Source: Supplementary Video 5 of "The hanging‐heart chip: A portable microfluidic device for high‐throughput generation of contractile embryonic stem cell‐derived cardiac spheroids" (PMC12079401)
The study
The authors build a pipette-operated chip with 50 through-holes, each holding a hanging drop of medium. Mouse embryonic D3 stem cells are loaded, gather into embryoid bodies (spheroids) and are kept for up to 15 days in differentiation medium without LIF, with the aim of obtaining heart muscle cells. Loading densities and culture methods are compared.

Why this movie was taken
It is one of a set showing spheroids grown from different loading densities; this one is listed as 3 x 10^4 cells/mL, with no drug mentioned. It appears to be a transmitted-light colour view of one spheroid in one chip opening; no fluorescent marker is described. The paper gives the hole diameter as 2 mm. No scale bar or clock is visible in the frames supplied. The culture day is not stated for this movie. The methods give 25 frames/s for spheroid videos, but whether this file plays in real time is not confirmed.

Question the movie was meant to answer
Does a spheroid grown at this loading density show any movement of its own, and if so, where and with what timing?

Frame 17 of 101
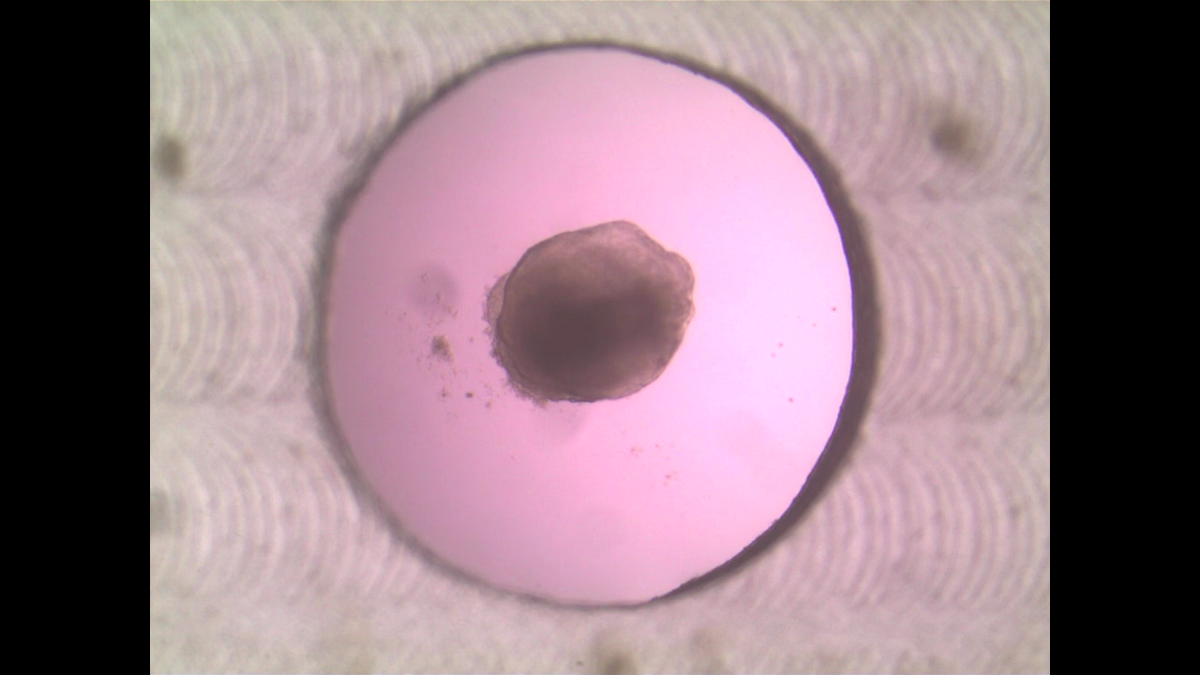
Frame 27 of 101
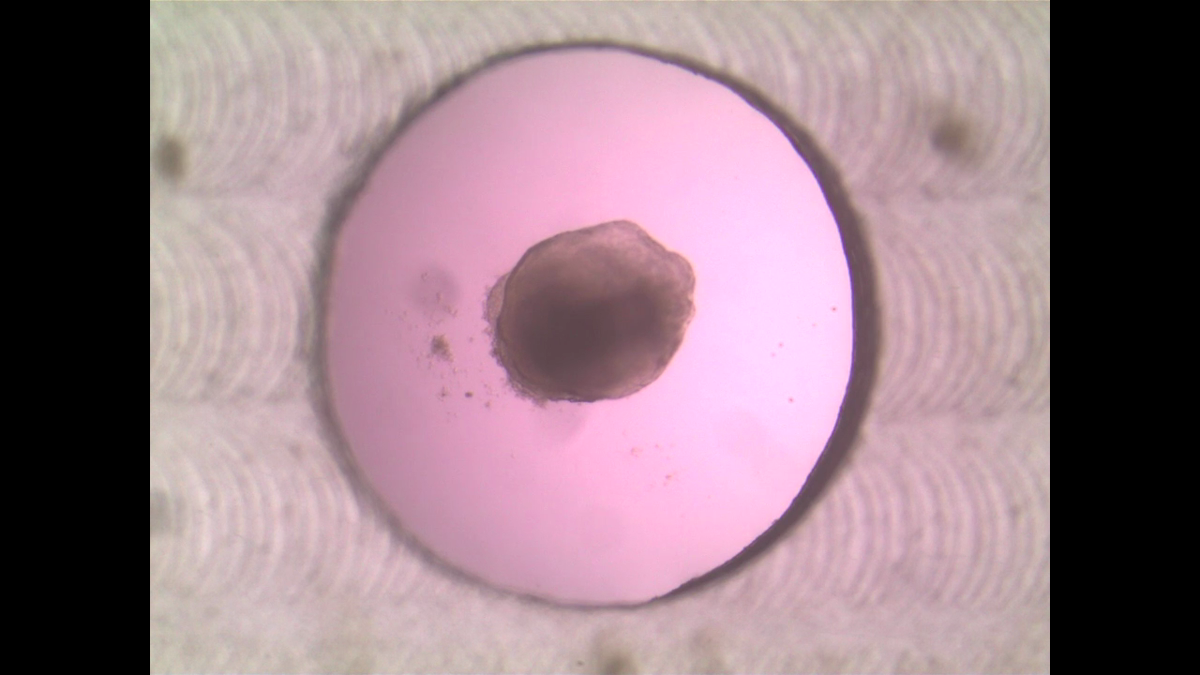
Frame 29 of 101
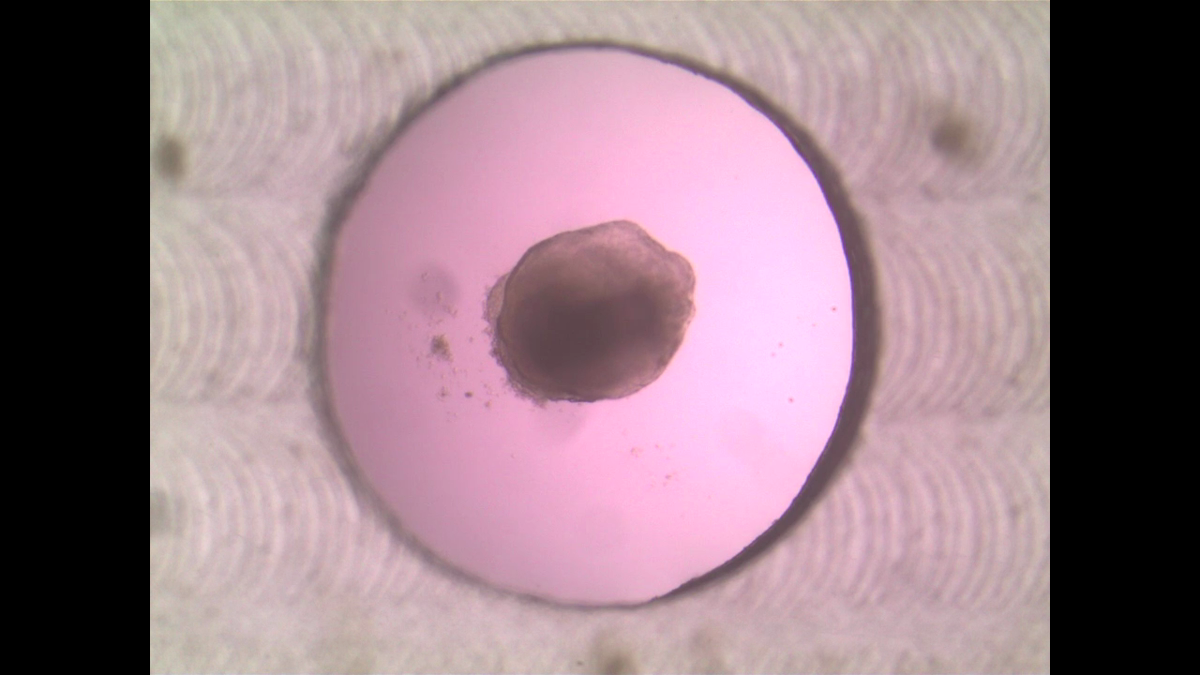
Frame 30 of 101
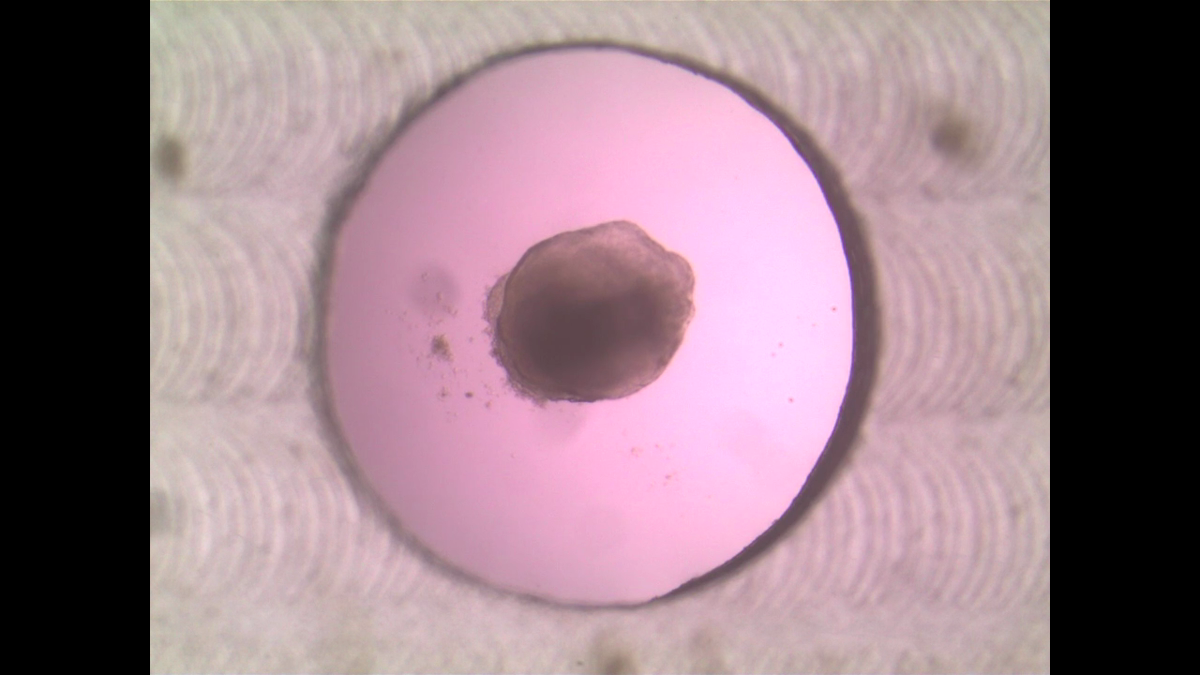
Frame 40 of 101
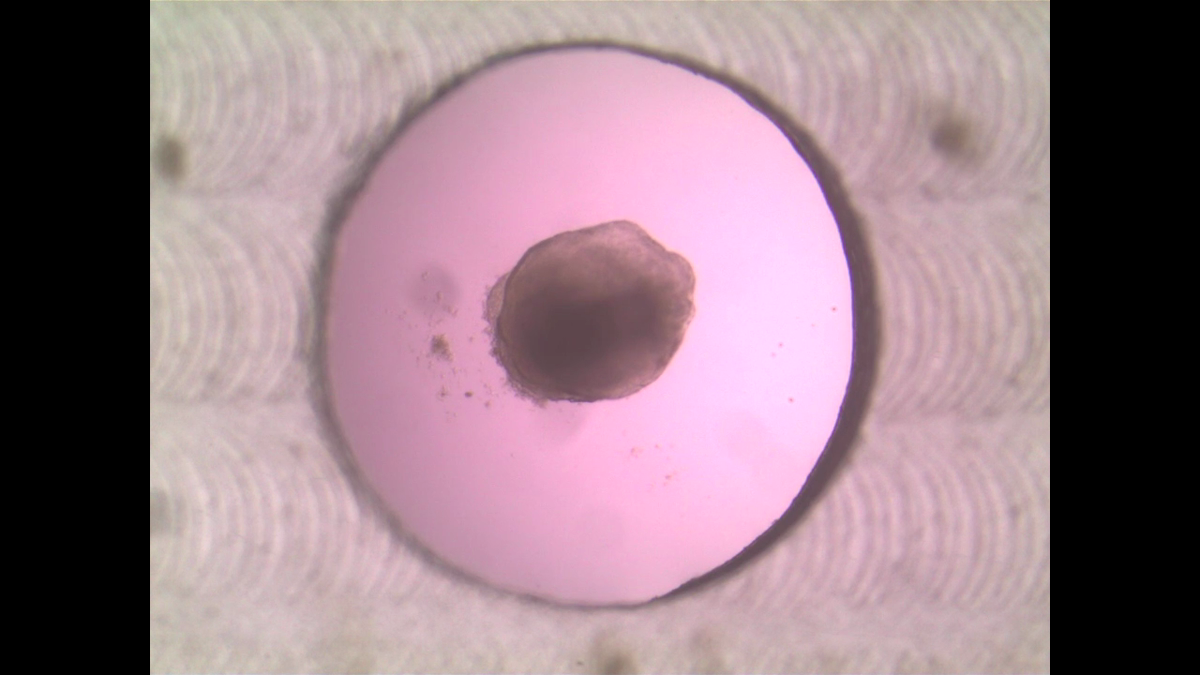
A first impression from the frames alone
The two ends beat out of step in a fixed order: lobes probably lead and the shed cells trail. In the tracked displacements in my notes, a flank-dominated pull is repeatedly followed two frames later by a lobe-weighted or more balanced one (7/9, 28/30, 41/43, 46/48, 77/79, 82/84), and I noted no clear reverse pair. This argues against two independent pacemakers, whose offset would wander, and against tracking noise. If the period is about 2.6 frames, two frames is less than one cycle, so the second member of each pair is caught earlier in its cycle. The lobes then move first and the flank last. If the true period is an alias for which two frames is slightly more than a whole number of cycles, the order reverses. Lobes leading is the simpler reading and also fits shed cells that lag through fluid or strands. It could instead be electrical conduction from a pacemaker near the lobes, but a delay of a sizeable part of the cycle would be slow for well-coupled cardiomyocytes.

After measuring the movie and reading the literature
Beating embryoid body twitches in fixed spatial order
In one filmed ball of mouse stem cells, the pale lobes and the opposite flank twitch a few hundredths of a beat apart, in the same order each time, but the film is sampled so sparsely that which end goes first is not settled, and indirect signs favour the flank rather than the lobes.

What cannot be settled comes first: the movie has no clock, no repeat and too few frames per beat, so which end moves first, and why, is untested by any direct measurement.

What is seen, in one embryoid body, is a single rhythm with a fixed spatial order. The pale lobes swing left and down and the debris beside the ragged flank is drawn toward the body, by up to 1.3-1.9 px, against a chip rim steady to 0.03 px. Lobes, debris and dots share one period (5 of 5 regions). The named two-frame pairs keep their order in 6 of 6, and three-frame pairs swap it in 12 of 13, as a fixed lag predicts. The lag is only 0.02-0.04 cycle, not "a sizeable part", and forms a gradient from top lobe to bottom and flank. Margin tissue is offset like the loose cells, so passive trailing is an unlikely cause.

The interpretation that lobes lead is not established. Counting cannot tell forward from backward time at 2.6 frames per beat. A twitch contracts fast and relaxes with a tail. In apparent order 3 of 10 regions, all on the lobe side, carry the tail before the peak; 7 show no significant difference. Lobe edges and dots are blurrier on the apparent fall. In a sister film at 25 frames/s the tail follows the peak, and thinning it to 0.6 cycles per frame reverses this in 12 of 12 offsets, against 0 of 30 at 0.4 or 1.4, though those offsets reuse one spheroid's beats. Against this, rise and fall times do not differ significantly in any of 10 regions, top-lobe sharpness is unchanged, and edges are broad at peak too. I put 65-70% on flank first.

A rolling shutter probably adds to the lag: it follows image row (r = -0.83) and sister films slope the same way. As sole cause it is less likely, since debris shows no row trend and differs from the right lobe in the same rows in 3 of 5 bands; the difference fades in the lowest band.

By inference from twitch width, the lag is roughly 20 ms over 0.75 mm, a few cm/s. Murine stem-cell cardiomyocyte strands conduct at 5.5 cm/s and organoids at 2.5-5 cm/s, so nothing unusual is required. Contraction order within a beat is known from human sheets. The paper reports beating ratio and frequency, not regional timing. Fast global-shutter filming with a calcium dye would decide direction.

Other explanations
(1) Lobes lead (first reader): about 30-35%. For: simplest counting; 7 of 10 regions lack a clear reversed tail; rise/fall test neutral. Against: tails in 3 of 10 regions, blur, thinning control. A true 25 frames/s would mean about 9.7 Hz and twitches of about 20-25 ms, against about 130-160 ms in s002/s012. (2) Rolling shutter as sole cause: about 20%; part contributor likely. For: index correlates with row (r=-0.83), s002 slope matches, s012 slope has the same sign. Against: debris has no row trend (+0.08 per 100 px versus -0.35 on the right), same-row differences in 3 of 5 bands. A global-shutter film, not available, is needed. (3) Passive lag of shed cells as the cause: 10%. Ragged margin and bottom tissue have the same or larger offset, but tissue and debris cannot be separated fully at the margin. (4) Two independent pacemakers: <2%, equal period and 6/6 order. (5) Drift or tracking noise: <1%, rim 0.03 px. (6) Abnormally slow conduction: not needed, lag is about 2-4% of a cycle.

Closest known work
Nearest: PMC7511828 (opened): human iPSC-cardiomyocyte sheets filmed at 150 Hz; excitation spreads from one region, contraction starts at several sites and relaxation order differs. Same: spatial order within a spontaneous beat. Differs: flat human sheet with electrodes. PMC11838751 (opened): 3D activation maps of cardiac organoids, means about 2.5-5 cm/s; electrical and calcium, no brightfield order. PMC4585316 (opened): murine embryonic stem-cell cardiomyocyte strands at 5.5 +/- 1.5 cm/s; paced strands, not spheroids. PMC9830584 (opened): label-free mechanical waves in layers. PMC4736407 (opened): no embryoid-body delay in passages returned. Left as new: only the particular lobe/flank order in one free-hanging mouse embryoid body, and that strobing can reverse it.

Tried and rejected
Stage drift (rim SD 0.03 px). Strictly constant period (leaves scatter; slow phase drift fitted). Rise/fall 20-80% for direction: 10 of 10 intervals include zero. Top-lobe sharpness early versus late: no difference. Dot width at rest is unusable (2.88 +/- 0.61, neighbouring dot in window). Same-row contrast disappears at row 376. Repeats in s007, s008, s011: not measurable. Lag maps in s002, s012: sub-frame, mixed with rolling shutter. Eight literature searches found no direct match.

